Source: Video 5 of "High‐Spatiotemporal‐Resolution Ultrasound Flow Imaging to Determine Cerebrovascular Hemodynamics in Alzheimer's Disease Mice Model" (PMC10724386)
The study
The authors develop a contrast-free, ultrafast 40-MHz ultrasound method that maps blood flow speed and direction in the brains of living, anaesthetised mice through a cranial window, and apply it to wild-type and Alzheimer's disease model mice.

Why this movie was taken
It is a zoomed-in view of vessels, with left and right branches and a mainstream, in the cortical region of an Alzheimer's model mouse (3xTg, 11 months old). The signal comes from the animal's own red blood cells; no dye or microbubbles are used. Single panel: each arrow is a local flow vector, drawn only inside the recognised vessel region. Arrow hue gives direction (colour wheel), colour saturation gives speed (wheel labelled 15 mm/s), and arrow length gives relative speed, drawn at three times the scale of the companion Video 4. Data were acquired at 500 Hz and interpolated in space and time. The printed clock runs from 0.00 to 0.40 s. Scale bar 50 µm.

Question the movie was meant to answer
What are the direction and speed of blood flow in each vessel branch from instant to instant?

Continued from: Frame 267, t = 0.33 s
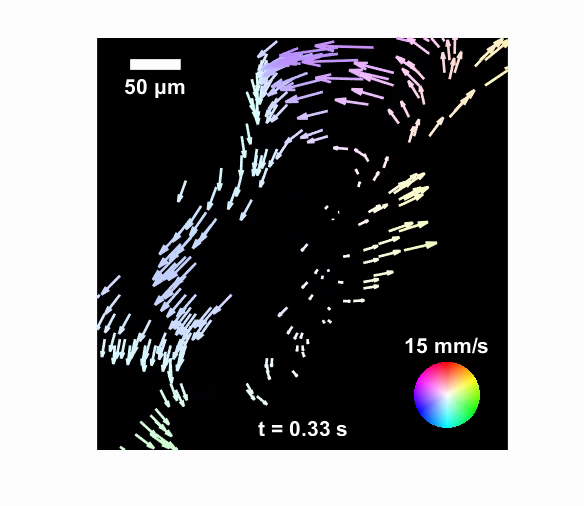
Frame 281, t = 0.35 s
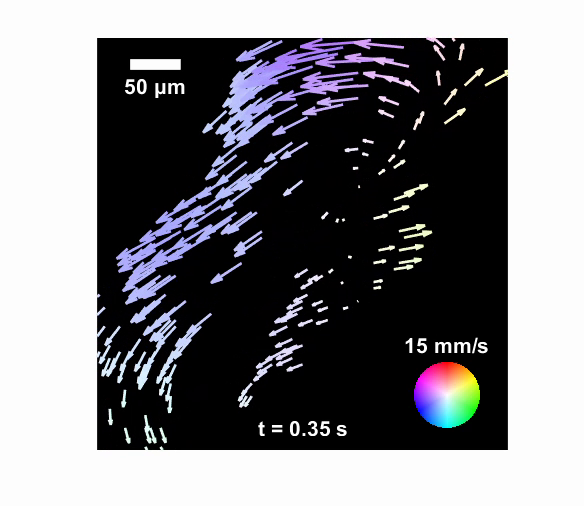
Blood runs away from the junction through almost the whole left branch again. The bend now flows more than twice as fast as in the similar episode near 0.22 s, although the stretch beside the junction runs only about half as fast. Flow quickens at the bend first, then in the upper limb, until a continuous fast stream links them by 0.35 s. The slant toward the inner wall at the far end fades and turns downward, though upper-limb and bend vectors still slant toward the outer wall.

The lower mainstream goes from near-stalled to a weak flow pointing obliquely away from the fork, while its upper outer wall still drifts outward more slowly. The outer right branch also drains more slowly. All three arms therefore appear to lose blood, which needs a supply outside the plane or biased velocities.

The left branch and lower mainstream gain the same sideways component, roughly 1–2.5 mm/s, but the middle mainstream and right branch do not, so no single velocity is shared by the field. Sustained tissue motion this fast remains implausible, so regional tracking bias over real outflow is likelier. The 0.13 s spacing does not establish a heartbeat, because the right branch fed inward last time.

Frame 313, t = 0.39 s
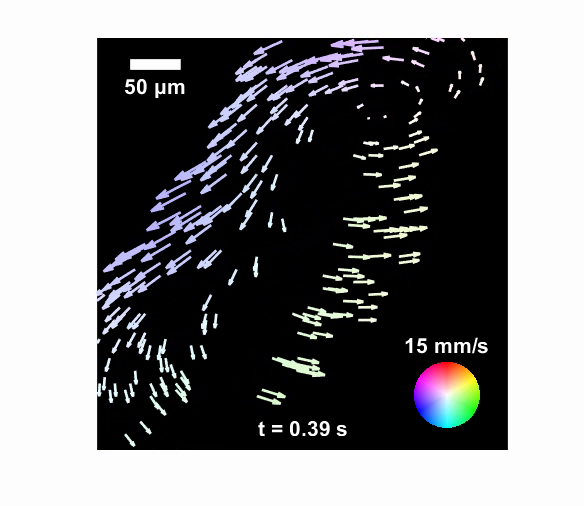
Blood still runs outward through the whole left branch, but the drive is fading: speeds fall beside the junction and along the upper limb, where inner-side vectors turn downward. The bend slows until about 0.37 s, then partly recovers. The tip of the far end quickens briefly by about 0.37 s, but sideways, toward its inner wall, then turns back along the vessel and eases. This is the longest outflow without an upstream reversal so far, so supply from the fork remains plausible.

In the mainstream, the weak flow away from the fork dies out near 0.37 s. Vectors at its lowest tip turn first, then nearly all come to point toward the outer wall. Lower down this partly feeds the fork, but higher up it crosses the vessel, so lateral velocity error probably persists. The right branch's outflow weakens and turns upward.

The left branch and lower mainstream share a sideways change only until about 0.37 s; afterwards the mainstream and bend gain opposite sideways components. No heartbeat period is established.

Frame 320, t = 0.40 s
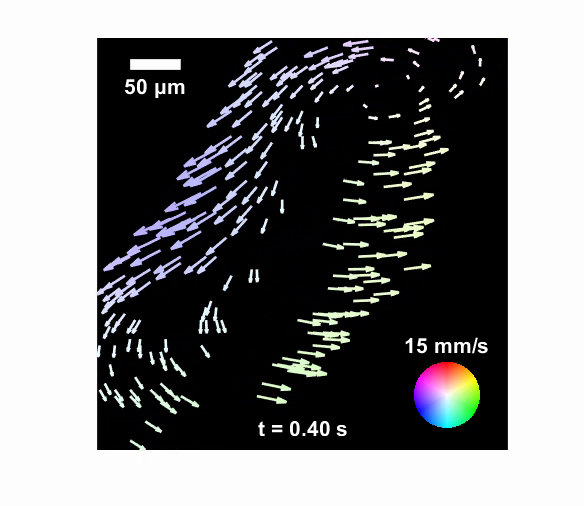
Blood still runs outward through the left branch as the movie ends, but the fork is losing its drive. Over about 10 ms, vectors beside the junction shorten further, while the outer upper limb and bend stay fast. Faster flow downstream than at its apparent source is hard to sustain in one tube of similar calibre, so inflow from outside the plane or biased velocities probably contribute.

Mainstream vectors lengthen, and the crosswise drift toward its outer wall extends up toward the fork, so this gain is not convincing extra supply. The far end turns obliquely toward its inner side, and the right branch tilts slightly outward. These changes share one sideways direction, but the bend hardly joins in. A regionally uneven lateral tracking bias therefore fits better than whole-brain motion, probably overlying real axial flow.

The expected run of heartbeats never emerged: 0.40 s shows repeated direction changes but no reproducible cycle, and artery or vein remains unresolved.

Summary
Red blood cells move through a cortical fork in one anaesthetised 3xTg mouse. Pressure differences should drive their flow, and viscosity should make it respond almost instantly. At 0.00 s, blood left the junction by both branches. The left branch then slowed and, between about 0.06 and 0.11 s, appeared to run back toward the junction while the mainstream also fed it. Outflow returned beside the junction by 0.13 s and peaked near 0.17 and 0.23 s, when right-branch vectors also swung inward. Beyond the bend, vectors swung across the vessel, toward its outer side near 0.22 s and its inner side around 0.28–0.31 s. Full outflow along the left branch ran from about 0.35 s to the end, fading beside the junction. Most of these swings are sideways. Along depth, taken as the ultrasound beam axis, change is slower: middle and upper mainstream and right branch stay directed upward almost throughout, rising to about 2 mm/s and fading after about 0.33 s. The left branch turns upward once, then downward. Visible inflow and outflow rarely balanced, so real flow is probably mixed with lateral velocity error, out-of-plane flow or tissue motion. No reproducible heartbeat cycle emerged.

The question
The movie answers it partly. It gives a direction and speed for each branch at every instant, but not all can be read as blood flow. The left branch runs outward at 0.00 s, junctionward at 0.08 s, and outward along its length at 0.40 s. The right branch runs outward at 0.00 s, apparently inward at 0.17 s, and outward at its far end at 0.29 s; its upward component never reverses. The mainstream runs toward the fork, though obliquely, at 0.08 s, but largely crosswise at 0.29 and 0.40 s. Speeds range from near-stalled to about 13 mm/s, highest beside the junction near 0.22–0.23 s. Artery or vein is unresolved: upward flow would suit an ascending venule if the brain surface lies above, the rule used in other cortical ultrasound (PMC9039668), whereas the opening divergence suggested a feeder.

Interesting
First, the left branch apparently reversed and recovered. Unlike the right-branch switch, this reversal also appears along depth in the upper limb, so it is the best candidate for real flow, as in a connecting segment between nearly equal pressures. Confidence is low, because the mainstream gained upward velocity at the same time and flows do not balance. Line-scan two-photon imaging of labelled red cells in the same vessel would test it.

Second, sideways velocity swings far more than depth-wise velocity, from about +4 to −12 mm/s beside the junction against −1.5 to +1.6 mm/s. Phantom work finds speckle tracking poorer across the beam than along it (PMC3439370). In the companion wild-type fork, side branches likewise flip sideways repeatedly while the mainstream's upward component stays near 12–15 mm/s, so such reversals are not evidence of Alzheimer's pathology. I favour lateral tracking or interpolation error; volumetric imaging, uninterpolated data and a flow phantom would test it.

Third, sideways outflow beside the junction peaked near 0.17, 0.23, 0.31 and 0.36 s, only 50–80 ms apart, too close for one surge per heartbeat. Uneven passage of red-cell clusters, tissue pulsation or tracking noise might cause this. Confidence is low. Longer recordings with simultaneous ECG, respiration and tissue-motion tracking would show which rhythm, if any, it follows.

